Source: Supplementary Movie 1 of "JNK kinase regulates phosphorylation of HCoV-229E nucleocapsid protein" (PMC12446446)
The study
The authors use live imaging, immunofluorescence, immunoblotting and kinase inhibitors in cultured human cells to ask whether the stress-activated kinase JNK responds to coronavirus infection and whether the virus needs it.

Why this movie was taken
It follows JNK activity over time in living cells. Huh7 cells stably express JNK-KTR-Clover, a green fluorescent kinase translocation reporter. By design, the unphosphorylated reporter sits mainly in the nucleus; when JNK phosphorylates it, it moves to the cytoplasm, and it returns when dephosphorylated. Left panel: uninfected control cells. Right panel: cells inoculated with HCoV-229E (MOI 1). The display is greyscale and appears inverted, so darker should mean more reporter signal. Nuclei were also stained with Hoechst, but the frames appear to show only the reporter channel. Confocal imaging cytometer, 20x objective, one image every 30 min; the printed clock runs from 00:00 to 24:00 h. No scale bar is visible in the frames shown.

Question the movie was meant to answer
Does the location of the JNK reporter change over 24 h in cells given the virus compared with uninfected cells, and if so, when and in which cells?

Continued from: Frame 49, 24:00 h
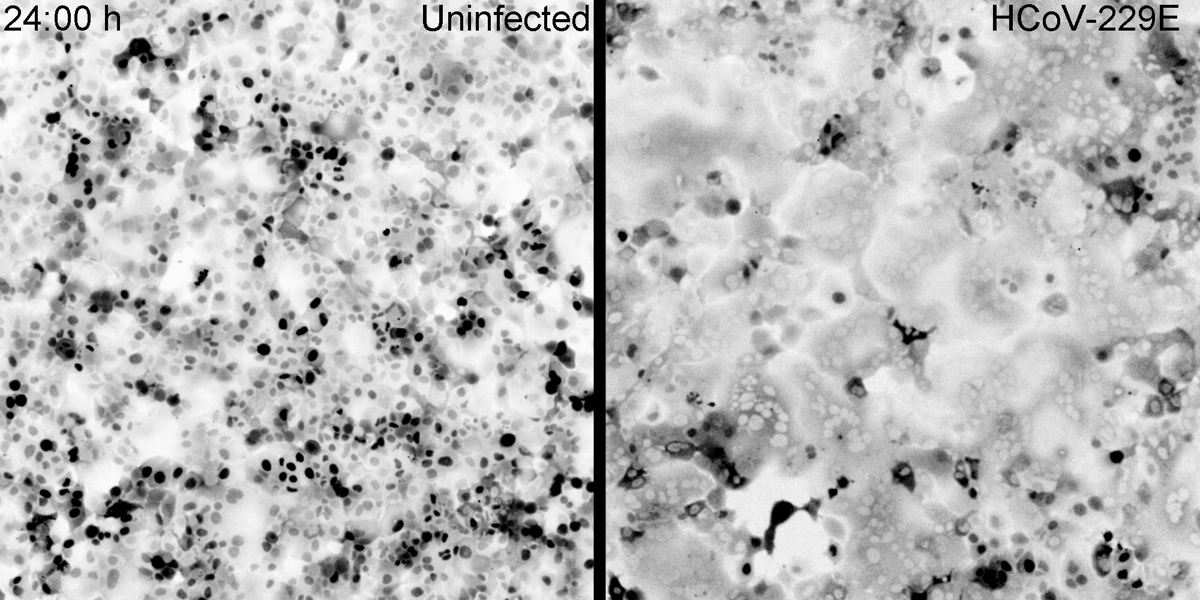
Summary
The reporter turns the balance of JNK against phosphatases into location: nuclear when JNK is quiet, cytoplasmic when it is active. At 00:00 h both Huh7 cultures were mostly quiet. Both lost about a quarter of their nuclear contrast in the first half hour and partly recovered by 03:00-04:00 h, probably a handling response. Contrast then slid in both, reaching the same low level at about 11:00 h, so the patches of export in inoculated cells around 08:00-10:00 h were not virus-specific. From about 12:00 h the cultures diverged: uninfected nuclei regained reporter while inoculated nuclei kept losing it, most steeply between 14:00 and 16:30 h. Export was widespread by 18:00 h and mostly lasted to 24:00 h.

The delay fits stress from viral replication or proteins better than entry. Meanwhile, inoculated cells came to resemble syncytia, as expected because HCoV-229E spike can drive cell-cell fusion (PMC5855709). After about 20:00 h openings grew in the sheet, and a dense body stretched across one thinned and recoiled. In the last hour, one syncytium took its reporter back into its nuclei.

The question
Yes: the reporter moves from nucleus to cytoplasm in much of the inoculated culture. Strongly reporter-filled nuclei fall to about a third of their starting number by 18:00-24:00 h, against a dip to roughly half and later recovery in the uninfected culture. The movie answers "whether" and "when" (after about 11-12 h) at population level, but only partly "which cells". The 00:00 h frame shows similar starting states, 09:00 h an equal shift in both, and 18:00 and 24:00 h the clear contrast. Without the uninfected panel, the early and mid-course shifts would be mistaken for infection.

Infection is unmarked, so infected, bystander and fused cells cannot be separated; at MOI 1, about a third of cells may receive no virus in the first round. Only one field per condition is shown, and focus and display level drift. Dividing cells also spread reporter through the cell body for a time. Reading export as JNK activity also needs a JNK inhibitor and a non-phosphorylatable reporter, since virus could disturb nuclear transport.

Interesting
First, fusion may spread the response. Many pale nuclei share grey sheets without visible partitions at 18:00 and 24:00 h, and strong expressers fade into them, so active kinase or viral components could reach nuclei of newly joined cells. I am fairly confident of fusion, less so of spread. Mixing cells with two membrane or cytoplasmic labels, with or without a fusion inhibitor, would test both.

Second, export is neither universal nor irreversible. Some nuclei stay dark to 24:00 h, including a small group at the upper right; they may be uninfected, late-infected, JNK-refractory or, if condensed, dying. Beside them, about twenty pale nuclei in one syncytium refill together between 23:00 and 24:00 h with little change in total reporter. JNK shutting off in shared cytoplasm would explain this, but so would failing nuclear export. Staining for nucleocapsid and phospho-JNK at the end, and a second export reporter that JNK does not control, would distinguish these.

Third, the fused-looking sheet seems to fail under tension: one opening enlarges and rounds, and the dense body recoils by 24:00 h. Contractility outlasting adhesion is plausible, but death alone could also open gaps. Myosin or ROCK inhibition, laser cutting, and adhesion and caspase reporters, with and without JNK inhibition, would distinguish these.

